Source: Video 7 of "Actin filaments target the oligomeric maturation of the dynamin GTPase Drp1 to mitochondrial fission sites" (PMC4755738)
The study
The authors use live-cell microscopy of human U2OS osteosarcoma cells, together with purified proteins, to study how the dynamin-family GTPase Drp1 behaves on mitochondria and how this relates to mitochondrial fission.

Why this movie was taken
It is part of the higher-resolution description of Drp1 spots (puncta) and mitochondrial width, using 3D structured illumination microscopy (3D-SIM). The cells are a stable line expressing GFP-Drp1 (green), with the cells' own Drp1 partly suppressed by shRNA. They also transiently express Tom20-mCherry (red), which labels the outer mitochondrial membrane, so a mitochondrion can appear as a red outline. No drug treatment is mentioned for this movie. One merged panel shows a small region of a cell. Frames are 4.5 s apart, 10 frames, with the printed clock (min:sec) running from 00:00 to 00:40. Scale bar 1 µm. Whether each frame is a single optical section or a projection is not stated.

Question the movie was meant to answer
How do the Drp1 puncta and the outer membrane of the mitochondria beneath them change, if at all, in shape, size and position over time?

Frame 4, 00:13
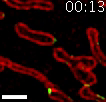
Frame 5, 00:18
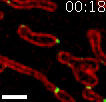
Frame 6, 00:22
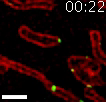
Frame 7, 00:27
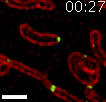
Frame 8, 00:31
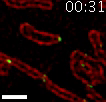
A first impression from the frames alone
The Drp1 cap on a closed daughter tip dims at separation, then brightens and lasts about 27 s. Seen: the compact Drp1 spot at 00:09 leaves only a dim cap on the upper tip at 00:13. The cap is brighter by 00:18, and at 00:36-00:40 it is a strong, round spot, although Tom20-mCherry fades over the same period. Known: Drp1 is expected to disassemble after GTP hydrolysis, though post-fission remnants on tips have been reported. Inference: the dip and recovery suggest that the scission assembly mostly disperses and the curved, adaptor-bearing tip then recruits Drp1 again. Otherwise, the same oligomer may have left the focal plane and returned. A cap that grows with no neck to cut would be a separate, non-constricting Drp1 state.

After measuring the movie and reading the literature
Drp1 left on one new mitochondrial tip flickers
In one filmed division, a spot of the division protein Drp1 stays on only one of the two new mitochondrial ends, dimmest in the first frame after the split and brighter but unsteady later; whether new Drp1 was added was not tested.

Not tested, and needed: total Drp1 through the volume, bleaching of the cap, and an untagged control. Without them the cause of this dip and return is open.

What is seen is one division. The compact Drp1 spot at the neck (4052 at 00:09) becomes a faint cap on the upper daughter at 00:13 (418); the lower tip carries essentially none. The cap persists in 7 of 7 later frames and is strong at 00:36-00:40 (2413, 2181) while red fades. The first reader's description holds, with corrections. The return is unsteady, halving again at 00:31; the raw trend is weak (rho 0.71, p 0.07; p 0.27 without the first frame); and the pre-fission level is not regained. The cap's steps also follow those of other green in the field (rho 0.89, n = 6), so some flicker is shared, although at the key step the rest rises only 1.16-fold against 3.4-fold. Relative to other green the cap does climb (rho 0.96), but other puncta leave or dim meanwhile.

A tip that recoils 0.28 µm into the dim frame may lose signal in 3D-SIM, which needs many exposures. In the same field, a punctum on an unsevered tubule drops from 3586 to 183 and returns to 1536 as it moves about 12 pixels. Deep single-frame dips therefore do not require scission. Against this, the daughter's walls are sharp at 00:13, and later flicker does not track motion.

Of the two other divisions I could follow, Video 2 (single-plane confocal) shows both new tips brightening over about 12 s; Video 8 (3D-SIM) shows a remnant of 497, then 0, 0, 235 and 0, with no sustained recovery. Videos 3, 9 and 10 gave no clean test.

The paper already reports Drp1 staying on new ends, on one end only in 30% of 20 fissions. Figure 4E shows this very event to 18 s, including the dim and brighter frames, without comment in the passages read. Its confocal examples look mixed by eye. The nearest other paper opened, PMC13364638, reports DRP1 shared about equally between tips and rotating there.

My judgement (inference): this is the residual Drp1 the authors reported, with a dip probably deepened by motion or focus. What is left as new is the unsteady brightening after 18 s, in one tip; true regrowth remains possible at about 0.28.

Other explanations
1. Real re-recruitment or regrowth on the new tip, from cytosol or along the outer membrane (about 0.33). For: cap relative to other green rises; Video 2 both tips rise, upper zone 19 to 40-49 and lower zone 2 to 70 thousand units. Against: the second halving at 00:31, weak raw trend, Video 8 without sustained recovery, source Figure 3S1C fading, no bleaching or volume data. 
2. Pure focus, motion or display artefact with constant Drp1 (about 0.05). For: the unsevered-tubule comparison and shared frame-to-frame changes (rho 0.89). Against: cap at most 0.66 of the pre-fission level, sharp walls, only 1.16-fold rise in other green at the key step. 
3. Merging with a visible incoming punctum: none seen in frames 4-10, but 4.5 s sampling could miss it. 
4. Red bleed-through: slope 0.02-0.05 and red falls; disfavoured. 
5. GFP tag: reported to hinder oligomer disassembly; could explain persistence, not the rise. Untested here.

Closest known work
PMC4755738 (source, opened): same event, persistence and asymmetry; late brightening not discussed. Nearest other paper: PMC13364638 (Nat Cell Biol 2026, passages opened): SIM of mEGFP-DRP1; after fission DRP1 splits about equally onto the two tips, each about half as bright, and rotates there, proposed kinetic trapping by curvature; intensity traces of 3 fissions. Same: DRP1 stays on curved new tips. Differs: equal split, no dip and regrowth in passages read; its rotation also offers a mechanism for flicker without recruitment (my inference). PMC5970238 (Sci Rep 2018, passages opened): assembly and disassembly around fission in 91 of 186 trajectories. PMC7479153 (Sci Rep 2020, passages opened): GFP tag favours persistent oligomers. PMC10052876 (abstract only): SLC25A46 at tips with DRP1. Left as new: only the unsteady brightening after 18 s.

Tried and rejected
My earlier statement that other puncta do not follow the cap was wrong as worded: levels do not correlate (rho -0.07, p 0.88) but steps do (rho 0.89, p 0.019). Motion as the cause of later flicker: rho -0.14, p 0.76. Whole-organelle defocus at 00:13: walls sharp. Saturation: cannot create the dip, since it clips the pre-fission spot. Correlation with the lower-right contact punctum: rho -0.21, p 0.64, uninformative at n = 7. Steady growth: not supported in raw values. Seven literature searches: no direct report.

